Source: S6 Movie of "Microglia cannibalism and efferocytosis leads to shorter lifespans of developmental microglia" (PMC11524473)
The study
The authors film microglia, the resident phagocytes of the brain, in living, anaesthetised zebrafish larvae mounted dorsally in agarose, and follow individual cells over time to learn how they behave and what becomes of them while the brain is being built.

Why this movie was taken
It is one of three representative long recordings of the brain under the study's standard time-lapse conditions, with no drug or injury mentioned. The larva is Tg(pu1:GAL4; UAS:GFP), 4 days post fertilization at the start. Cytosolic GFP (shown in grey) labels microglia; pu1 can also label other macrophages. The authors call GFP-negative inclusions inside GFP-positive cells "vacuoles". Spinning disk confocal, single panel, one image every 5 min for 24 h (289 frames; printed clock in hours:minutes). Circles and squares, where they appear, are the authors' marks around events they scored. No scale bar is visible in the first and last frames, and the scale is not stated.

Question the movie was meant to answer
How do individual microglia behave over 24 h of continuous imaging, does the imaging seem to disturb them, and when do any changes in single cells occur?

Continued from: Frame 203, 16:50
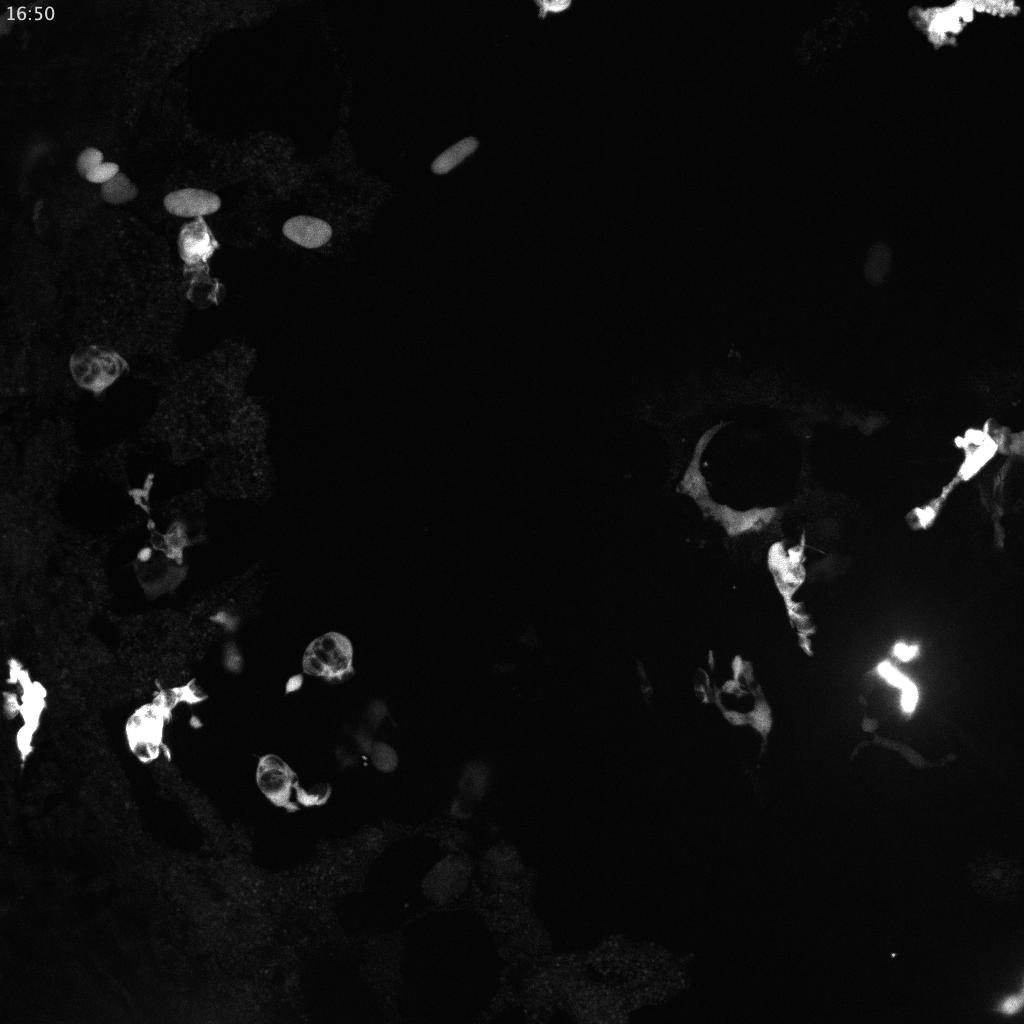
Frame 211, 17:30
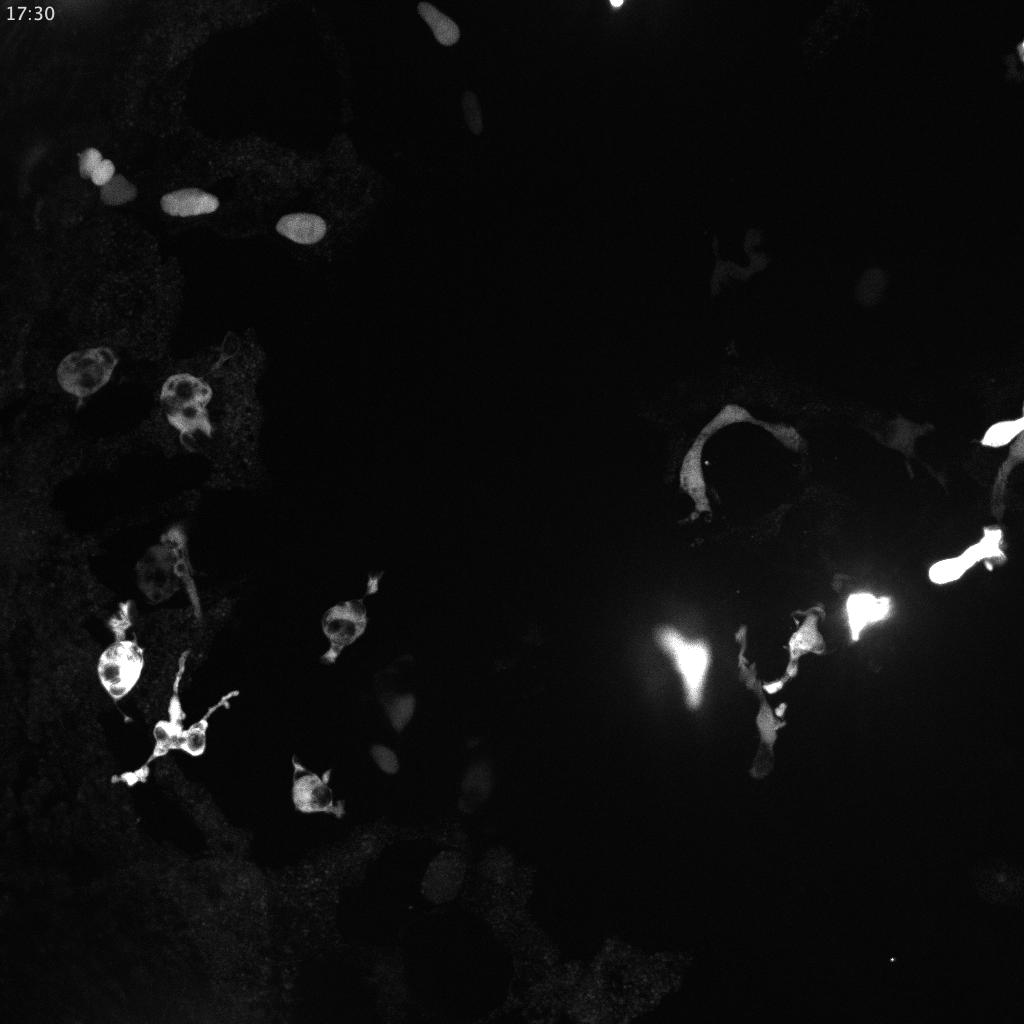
The right-hand microglia are using cups as brief probes rather than finishing one engulfment. The dim cell's ring has opened by 16:55. The cell stretches into a rod by 17:05, draws back down by 17:15, then re-extends with branched tips, so my phagocytic cup reading at 16:50 probably overstated a transient contact. Its brighter neighbour throws out a ring-tipped stalk by 17:05, withdraws it within five minutes, and forms a cup on the opposite side by 17:15. By 17:30 processes of the two cells nearly meet.

At the lower left, a bright cell is back beside the faint patches by 16:55, favouring a focus shift over death there. It presses against its vacuolated neighbour until two separate cells emerge by 17:30, one rounded and one branched.

The upper-left microglia leaves its intact oval cell and compacts around its vacuoles. Several very bright amoeboid cells crawl past the right-hand microglia without visible engulfment. No death is marked.

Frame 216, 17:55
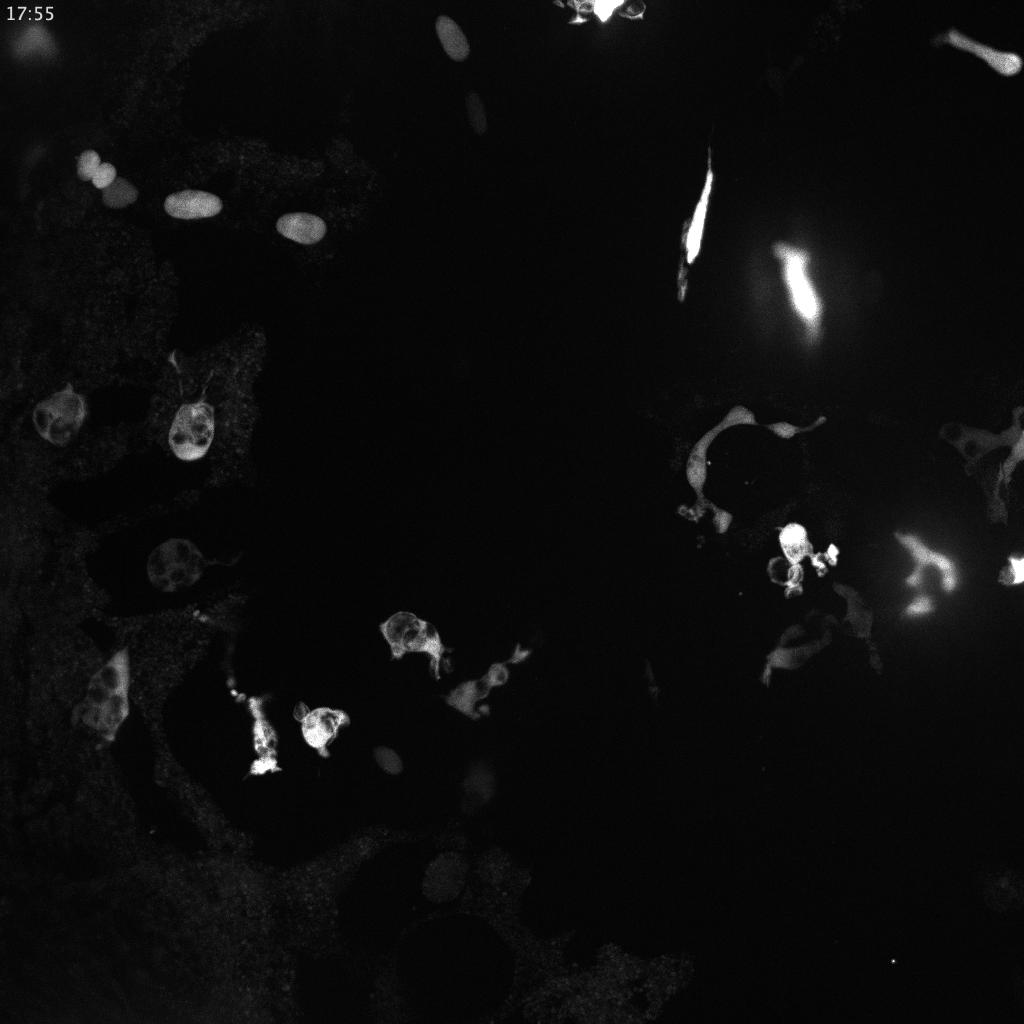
One right-hand microglia may be entering death, while several lower-left microglia migrate toward the brain centre. The brighter right-hand cell moves up toward the curved microglia, extends a ring-tipped end at 17:40, and draws in by 17:45. At 17:50–17:55 its body becomes very bright and round, surrounded by thin-walled rings and knobs. These could be blebs of a condensing cell or large phagosomes at short processes. Earlier compact cells recovered and no circle appears, so death is only a possibility.

At the lower left, the bright branched microglia reverses its branches and hauls its body inward by 17:50, then extends a fine, beaded process back. Three neighbours also shift inward while the oval cells stay put, which argues against tissue drift and might reflect a shared cue. The rounded vacuolated cell dims but keeps its outline, probably moving in depth.

A very bright amoeboid cell crosses the curved microglia at 17:35 and leaves it intact.

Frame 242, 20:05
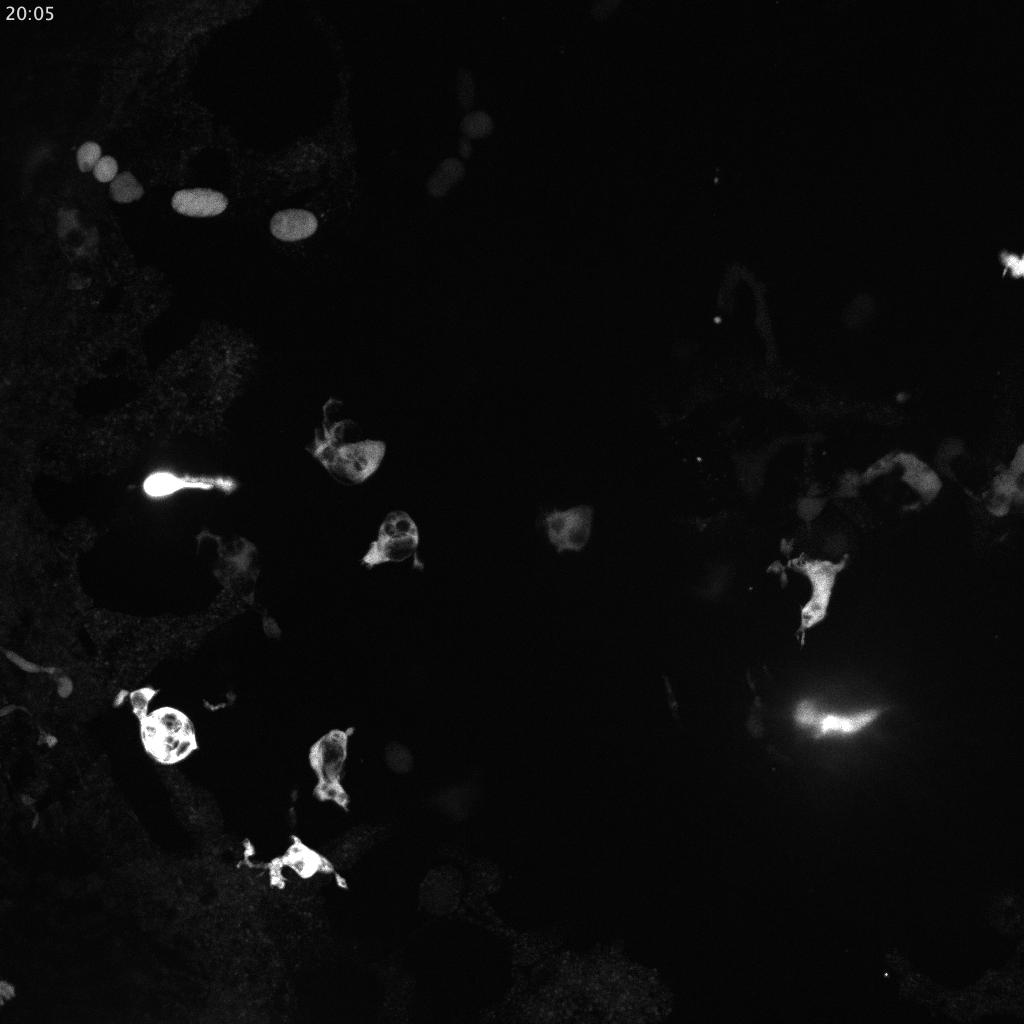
The microglia suspected of dying at 17:55 probably survives, so its bright, knobby shape was more likely transient compaction or process remodelling. By 18:15 the right-hand cell has processes again, and a compact cell there becomes branched at 19:20, then moves upward with forked tips at 20:05. The cell there brightens strongly around 18:40, so its identity is not certain throughout.

At the lower left, the beaded microglia thins to a strand with a blurred root by 18:15 and is missing by 18:25. From 19:25 to 19:30 a forked, very bright process with a similarly blurred root re-emerges at that same spot, then a ragged cell slides down from it by 19:45 and has a solid, branched body by 20:05. This sequence fits one cell moving down in depth and back rather than a death, though it was out of view for an hour. Its vacuolated neighbour migrates down, compacts, reverses, and brightens sharply from about 19:15 into a round, vacuole-packed cell; entry into focus or condensation could explain this.

The upper-left microglia climbs toward the oval cells, which remain intact, then turns back and moves inward. Patrol thus continues, and no death is marked.

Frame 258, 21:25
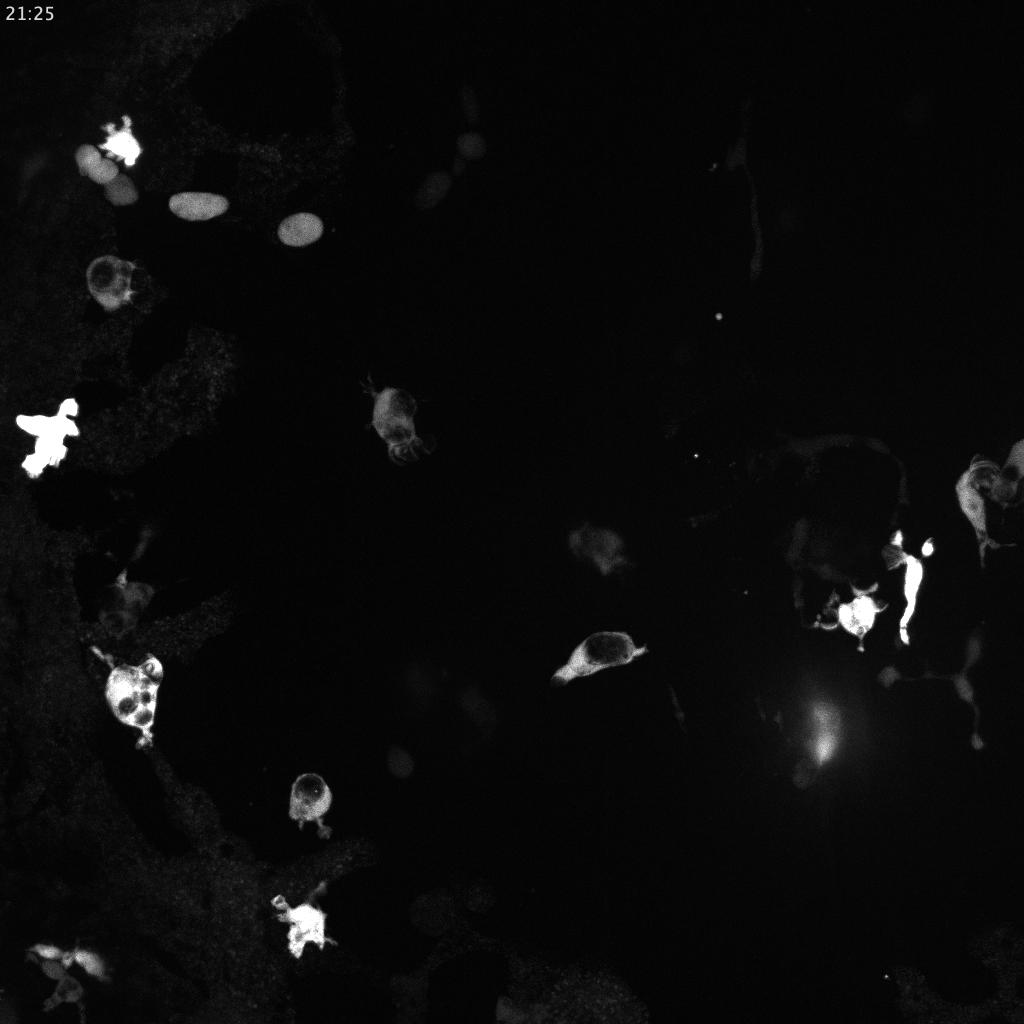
The microglia keep patrolling and reorganising their phagocytic compartments, and no death is marked. The bright, vacuole-packed lower-left microglia stays intact for 80 minutes, and by 21:25 it has shifted inward with short processes at both ends. This makes the condensation I raised at 20:05 unlikely.

A central microglia, probably arrived from the upper pair by 20:45, holds several vacuoles at 21:00 but a single large one from 21:10. Fusion fits, since zebrafish microglia are known to merge phagosomes into one large compartment, though a changed focal plane could look similar. Its upper partner climbs toward the oval cells by 20:45 and returns; a very bright amoeboid cell meets it at 21:00, then leaves it whole.

On the right, the branched microglia compacts by 20:30, and very bright cells press against it at 20:45. By 21:25 a very bright, compact cell with cupped tips and small vacuoles sits there. It could be the same microglia condensing or a replacement, so its fate is unresolved.

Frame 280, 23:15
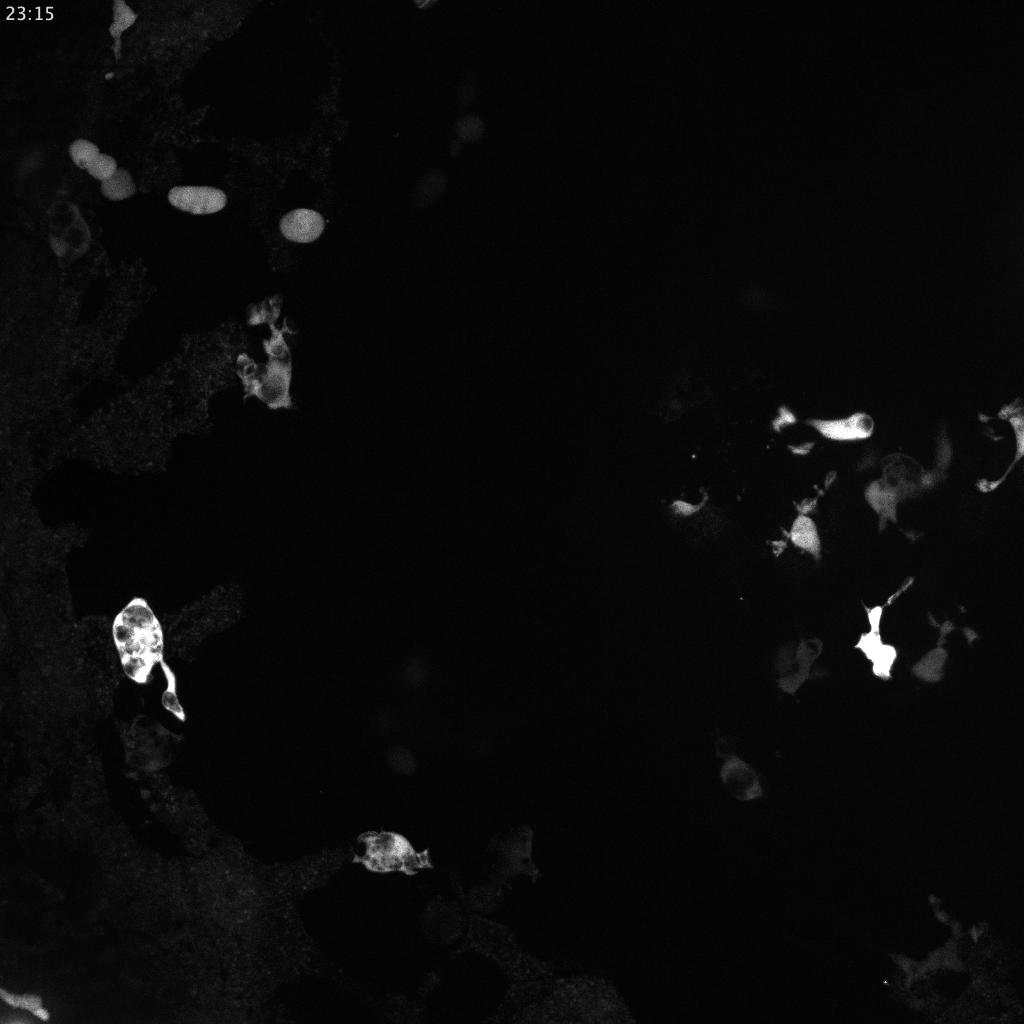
The microglia stay active late in the recording: the vacuole-packed lower-left cell keeps its place and cytosolic GFP for nearly two hours, switching between ragged and smooth outlines. At 23:15 it extends a stalk with a vacuole-bearing tip toward its dim, vacuolated neighbour. This could be phagocytosis at a branch tip, but no cargo is seen entering. The neighbour has migrated down past it while carrying its own vacuoles.

The upper central microglia again climbs to an oval cell by 22:00, touches it and heads back by 22:40, leaving it whole. The central microglia moves down and dims, probably changing depth, but keeps one large vacuole, which supports my fusion reading over a focal-plane effect.

On the right, more process-bearing cells appear from 22:20, and by 23:15 several crowd together around very bright cells. Migration, perhaps in depth, fits better than division; a shared attractant is only a guess. The compact right-hand cell's fate remains unresolved. No death is marked.

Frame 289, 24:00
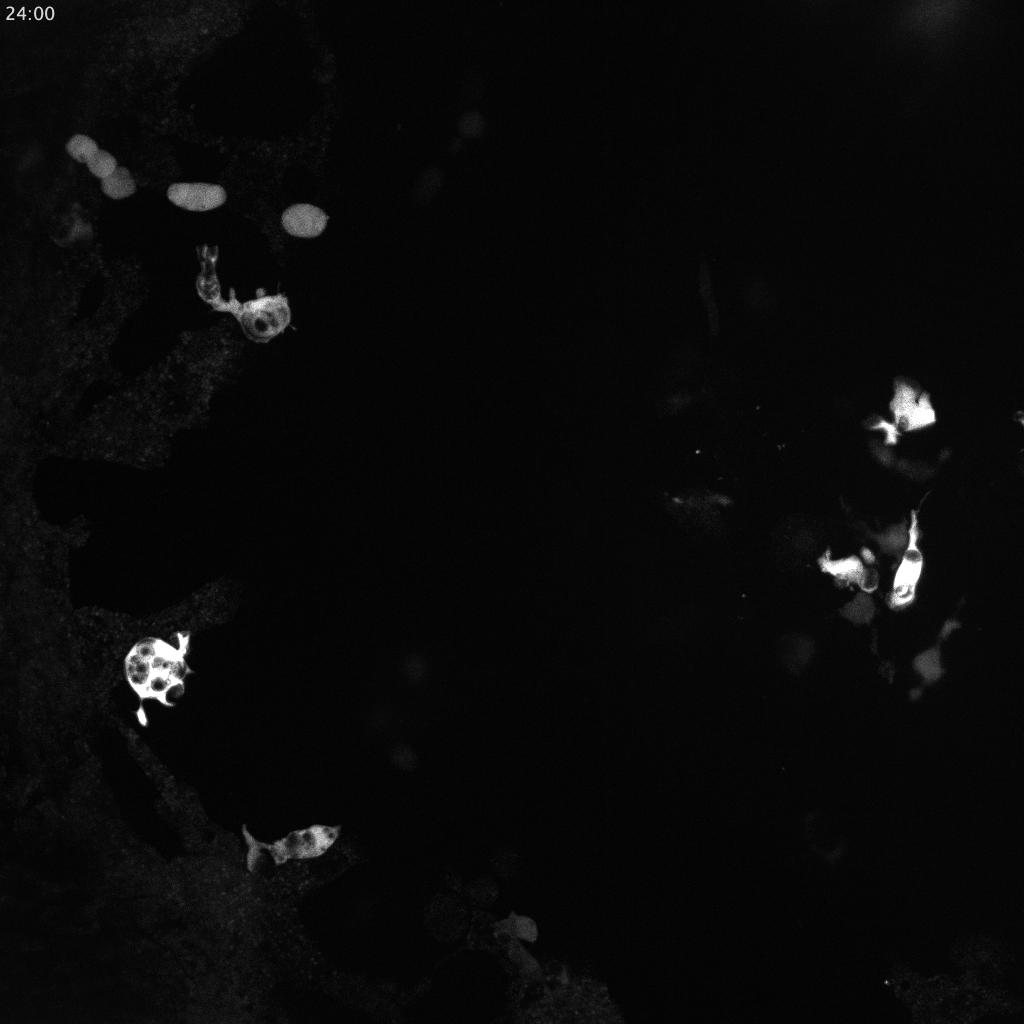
After 24 hours the surviving microglia are still probing, migrating and probably taking up material. The lower-left cell withdraws its vacuole-tipped stalk within five minutes, pushes out another by 23:50 and draws that back to a stub by 24:00, while its soma stays packed with vacuoles. Repeated probing with occasional phagosome delivery would fit, although no vacuole was followed inward. Its dim neighbour fades from view, probably moving in depth.

On the right, the very bright cell forms a cupped tip by 23:30, hauls itself upward and from 23:45 carries a distinct vacuole, suggesting phagocytosis; brightness alone therefore does not separate microglia from other macrophages, as I had implied. Its neighbour withdraws a ring-studded process just as quickly. A small cell nearby thins to a faint streak, so death or focus change is possible.

The upper central microglia touches and releases the oval cell again, while the lower one follows its process outward.

All nine marked losses fell between about 01:35 and 07:50 and were scattered, so death did not build up as imaging continued. That argues against progressive, widespread damage, though not against an effect confined to the early hours.

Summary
Microglia survey the larval brain with motile processes. They probably engulf material at process tips and collect it in GFP-negative vacuoles near the soma. At 00:00 most cells are branched. Between about 01:35 and 07:50 nine marked cells are lost one by one. Several fall from bright to a faint ghost within 5–10 minutes without moving, as at 01:35, 03:20–03:25 and 04:00–04:10; one condenses and beads by 06:55 before the same abrupt loss by 07:15; and one rounds up, swells and fades slowly from 07:15. Neighbours approach the remains, and from 06:25 one spreads a rim around the central ghost and then moves its body onto it, but complete uptake is never resolved. Survivors extend a process and pull the body after it; one patrols back and forth from 12:10 to 13:05 and has left view by 13:50, probably in depth. They also cycle between probing and compact, vacuole-packed shapes. Contacts with smooth oval cells, probably not microglia, end in release. The GFP-filled area roughly halves from 04:00–06:00 to 22:00–24:00 and outlines become more compact, although many cells still move and probe. Emigration, movement in depth, dimming and unmarked death could all contribute.

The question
The movie answers it partly. Individual behaviour is clear: microglia survey, migrate, change shape and load vacuoles. Marked losses are scattered in place and spread over about 01:35–07:50, none later; most leave a ghost or fragments where the cell stood, which supports death over focus change, but no death marker is present. Surviving activity at 13:05, 17:30 and 24:00, without synchronous collapse, argues against severe general damage. It does not exclude milder disturbance: the early clustering of losses, thinner population and greater compaction could partly reflect imaging, and the tissue in focus also changes. A second recording of the same kind carries only two marked losses, also within the first eight hours. A comparison with unimaged siblings would be needed.

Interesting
1. Dying microglia look different but may share a lytic end. Bright cells, condensed or not, lose most of their GFP within 5–10 minutes, while the round midline cell widens about 1.4-fold as its GFP falls to about a third, as dilution by swelling would predict. A commentary on microglial death in zebrafish reports cells that shrink and burst, mostly by necroptosis (PMC11527359). Confidence is fairly high for the time courses, low for mechanism. Test with a membrane-impermeant dye, a caspase reporter and inhibition of each pathway.

2. Compact, vacuole-packed microglia often recover: the upper-left cell packed at 08:55 elongates by 10:20, and the lower-left cell survives long compaction. Compaction may be a digestive phase rather than a prelude to death. Confidence is fairly high for reversibility, low for function. Test with lysosomal and neuronal-corpse reporters, tracking vacuole load against fate.

3. One microglia reverses along a single track within 5–10 minutes (12:10–13:05). Its ends may alternate as the leading edge, perhaps guided by an axon or vessel. Confidence is moderate for reversal, low for guidance. Test by labelling axons and vessels alongside an actin or Rho-family GTPase reporter.

4. Debris is handled unevenly: the central ghost is rimmed by a neighbour more than two hours after it faded, while the beaded cell's strand stays uncleared beyond 10:35. Neighbours may need to find particular eat-me signals. Confidence is moderate for the rim, low for uptake. Test by labelling single microglia in a second colour and following that label into neighbours.

